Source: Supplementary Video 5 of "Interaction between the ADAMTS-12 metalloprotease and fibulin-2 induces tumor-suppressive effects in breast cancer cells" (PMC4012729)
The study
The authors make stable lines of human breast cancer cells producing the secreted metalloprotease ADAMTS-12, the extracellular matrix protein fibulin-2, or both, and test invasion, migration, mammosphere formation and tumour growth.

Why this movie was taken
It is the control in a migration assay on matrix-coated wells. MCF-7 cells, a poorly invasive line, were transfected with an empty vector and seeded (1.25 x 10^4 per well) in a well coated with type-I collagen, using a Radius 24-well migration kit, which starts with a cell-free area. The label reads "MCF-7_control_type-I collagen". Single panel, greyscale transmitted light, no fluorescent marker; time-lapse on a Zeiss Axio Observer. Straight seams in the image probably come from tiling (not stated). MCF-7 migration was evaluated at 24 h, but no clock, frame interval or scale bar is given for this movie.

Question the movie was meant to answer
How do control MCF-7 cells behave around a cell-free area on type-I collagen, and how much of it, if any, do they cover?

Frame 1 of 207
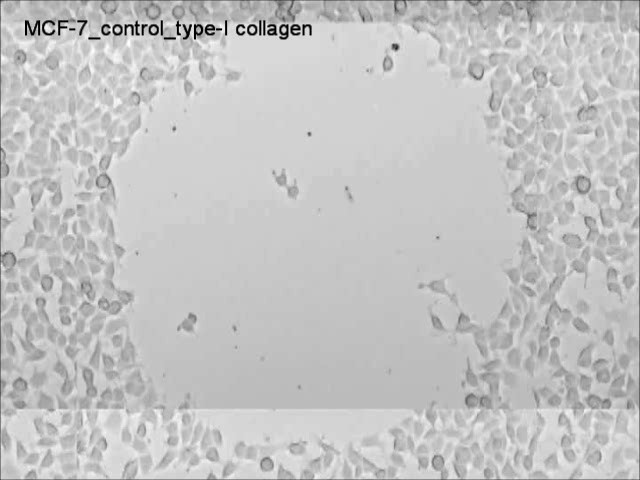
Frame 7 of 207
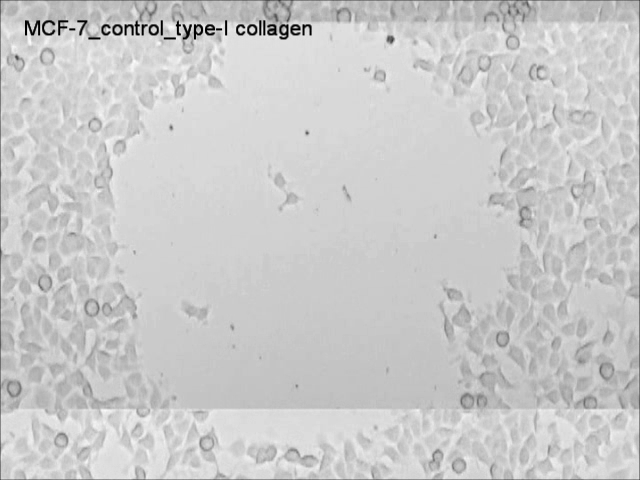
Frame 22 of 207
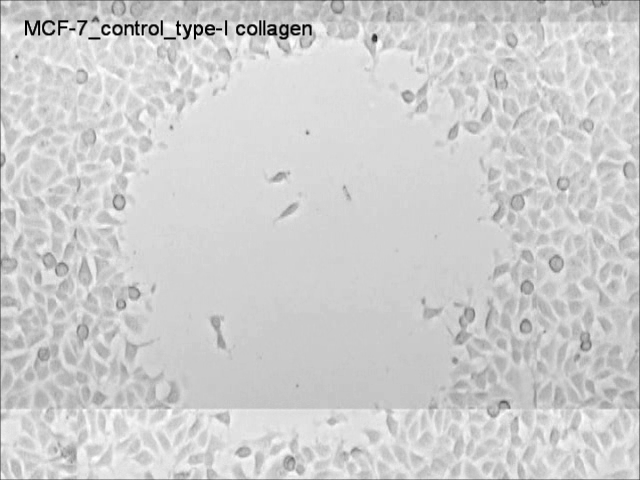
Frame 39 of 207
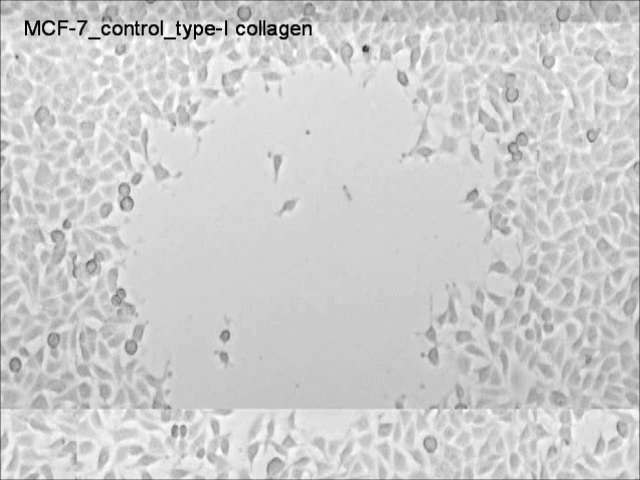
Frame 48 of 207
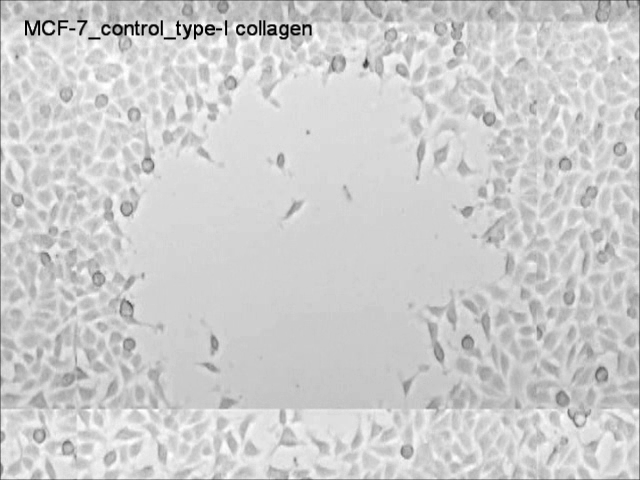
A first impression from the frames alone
A carried particle suggests bulk movement of the upper sheet stops while the front keeps advancing. A black particle beside the upper margin is carried inward, and somewhat toward the left, by roughly four to five cell lengths between frame 1 and about frame 117. It then moves back slightly and stays nearly still to frame 207, while the upper edge continues several cell lengths past it. Marks on bare collagen do not share this drift, so stage movement is unlikely. The inference is that closure has two local phases. First the cell layer moves as a body. Later the rows ahead of the particle spread, divide or detach from a stalled sheet. The gap-area curve alone does not show this switch. It is one particle, probably debris or a dead cell, and it may have changed carriers.

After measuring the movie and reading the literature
A speck stops, but the sheet does not
A dark speck carried by cells at the edge of a closing gap stops moving inward halfway through, but the cells beside it keep moving inward more slowly, so the stop belongs to the speck and whatever carries it and not to the sheet.

Two tests come first because they limit the claim. Cell density and divisions were not counted, so the cause of any slowing is untested. The flow near the particle did drop for a while, to 0.27 px per step at frames 133-163 from 0.95 before frame 118, before recovering to 0.56. That partly favours the first reader.

The described path is mostly real. One black speck beside the upper margin first slips outward 19 px, then moves inward to a maximum at frame 117, a net 73 px or four to five cells, drifting about 63 px left. It returns 21 px by frame 172 and regains about 10. A mark on bare collagen stays fixed to about 1 px in that direction, so stage drift is not the cause. Every third frame is a near-duplicate, leaving 138 time points.

The speck appears to ride a living cell. It lies in or against a rounded cell at frames 59-63, 122-123 and 146-161. The images do not show whether it is inside, or whether the carrier changed at about frame 120.

The decisive test was whether neighbours stop with it. Tracers that never came within 18 px of the speck, and that returned to their start under separately computed reverse flow, moved inward in 131 of 131 cases for frames 118-163 (median 16.2 px; speck -15.4) and 105 of 105 for frames 118-207 (median 24.5 px; speck -6.5). Block matching with the speck masked agreed in 6 of 6. These tracers are correlated and come from one region of one well.

The first phase does not fit either. In frames 73-118 the speck outran its surroundings: 112 of 119 tracers went no further than it did. It therefore exaggerated both the motion and the stop.

A gradual change lies beneath. Flow 25-50 px behind the upper edge fell from 0.85 to 0.41 px per step over the last three fifths of the movie, while edge advance fell from 1.40 to 0.91. Flow fell proportionally more than the edge, so the front's lead over the rows behind did grow, but without a stop. Left and right sides had a different time course. Late slowing of upper flow was clear in the fibulin-2 movie and weak or absent in the ADAMTS-12 movie: 1 of 2.

The paper measures covered area only (supplement legends). Faster edges with slower, later-slowing interiors are known in MDCK sheets, as is slowing with crowding.

Conclusion: the track is real; the inference that the upper sheet stalls is not supported. What remains is one particle with an unresolved carrier.

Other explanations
1. The whole upper sheet stalls and the front detaches (first reader): 0.03. 0 of 131 and 0 of 105 consistent tracers went as far back as the particle. Motion as one body before frame 117 is also contradicted: flow generally fell with depth, although in frames 1-61 the depth order is noisy.
2. Temporary local slowing of the neighbourhood, with the particle lagging on top of it: this part is real (0.27 px/step at frames 133-163, recovering to 0.56), and is compatible with the best explanation. As the full cause of the stop: 0.08, because neighbours still gained 16 px by frame 163 while the particle lost 15.
3. Change of carrier at about frames 117-124: about 0.4 within the best explanation. Abrupt reversal and shape change favour it; the images do not resolve it. Roundings at about frames 60 and 148 are about 58 steps apart, about 10 h if the movie spans 24 h (inferred), short for one cell cycle.
4. Particle stuck to the substrate after frame 117: 0.05. It moves about 10 px inward in frames 172-207 and is on a rounded cell at 146-161.
5. Stage drift: below 0.02.

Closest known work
PMC7498264 (passages opened), nearest: PIV kymographs of expanding MDCK sheets show a fast edge zone with sustained edge speed while radial velocity in the interior falls over time. Same: faster edge, slower interior, later interior slowing. Different: MDCK, outward expansion, 16 tissues per averaged kymograph.
PMC5990758 (passages opened): velocity decreases with distance from the front; proliferation leads to jamming and slowing; cells slow and speed up in waves. Same: gradient, slowing, temporary slowdowns. Different: MDCK strips, no gap closure, no carried particle.
PMC13404738 (abstract only): growth-driven closure of millimetre circular gaps; not read.
Left as new: only the history of one particle in one well, which establishes no general behaviour.

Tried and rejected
- Stage drift: rejected.
- Particle as a fair tracer of the sheet: rejected after frame 118, and it also outran the sheet before.
- Unmasked tracers at the particle's own position follow the particle; the 10 seeds nearest it in a check moved only 3-18 px and are contaminated by it. Not used as evidence.
- Early block matching had correlations of only 0.63-0.67, so the first epoch is weak.
- A switch shared by all sides: not seen. Left and right flow in this movie rises and then falls.
- Repeat of late slowing in s008: weak (top 5-25 px 0.92, 0.75, 0.98; 25-50 px 0.88, 0.95, 0.68; 50-80 px 0.97, 0.84, 0.66 over the last three fifths).
- Bottom side not measurable because of the tile seam. The faint bare-collagen dot could not be centroided. A check gave no output and was redone.
- Search for inclusions as tracers or inherited at division: nothing close.
- Not run: hand tracking of named neighbours, density or division counts, nuclear labels.

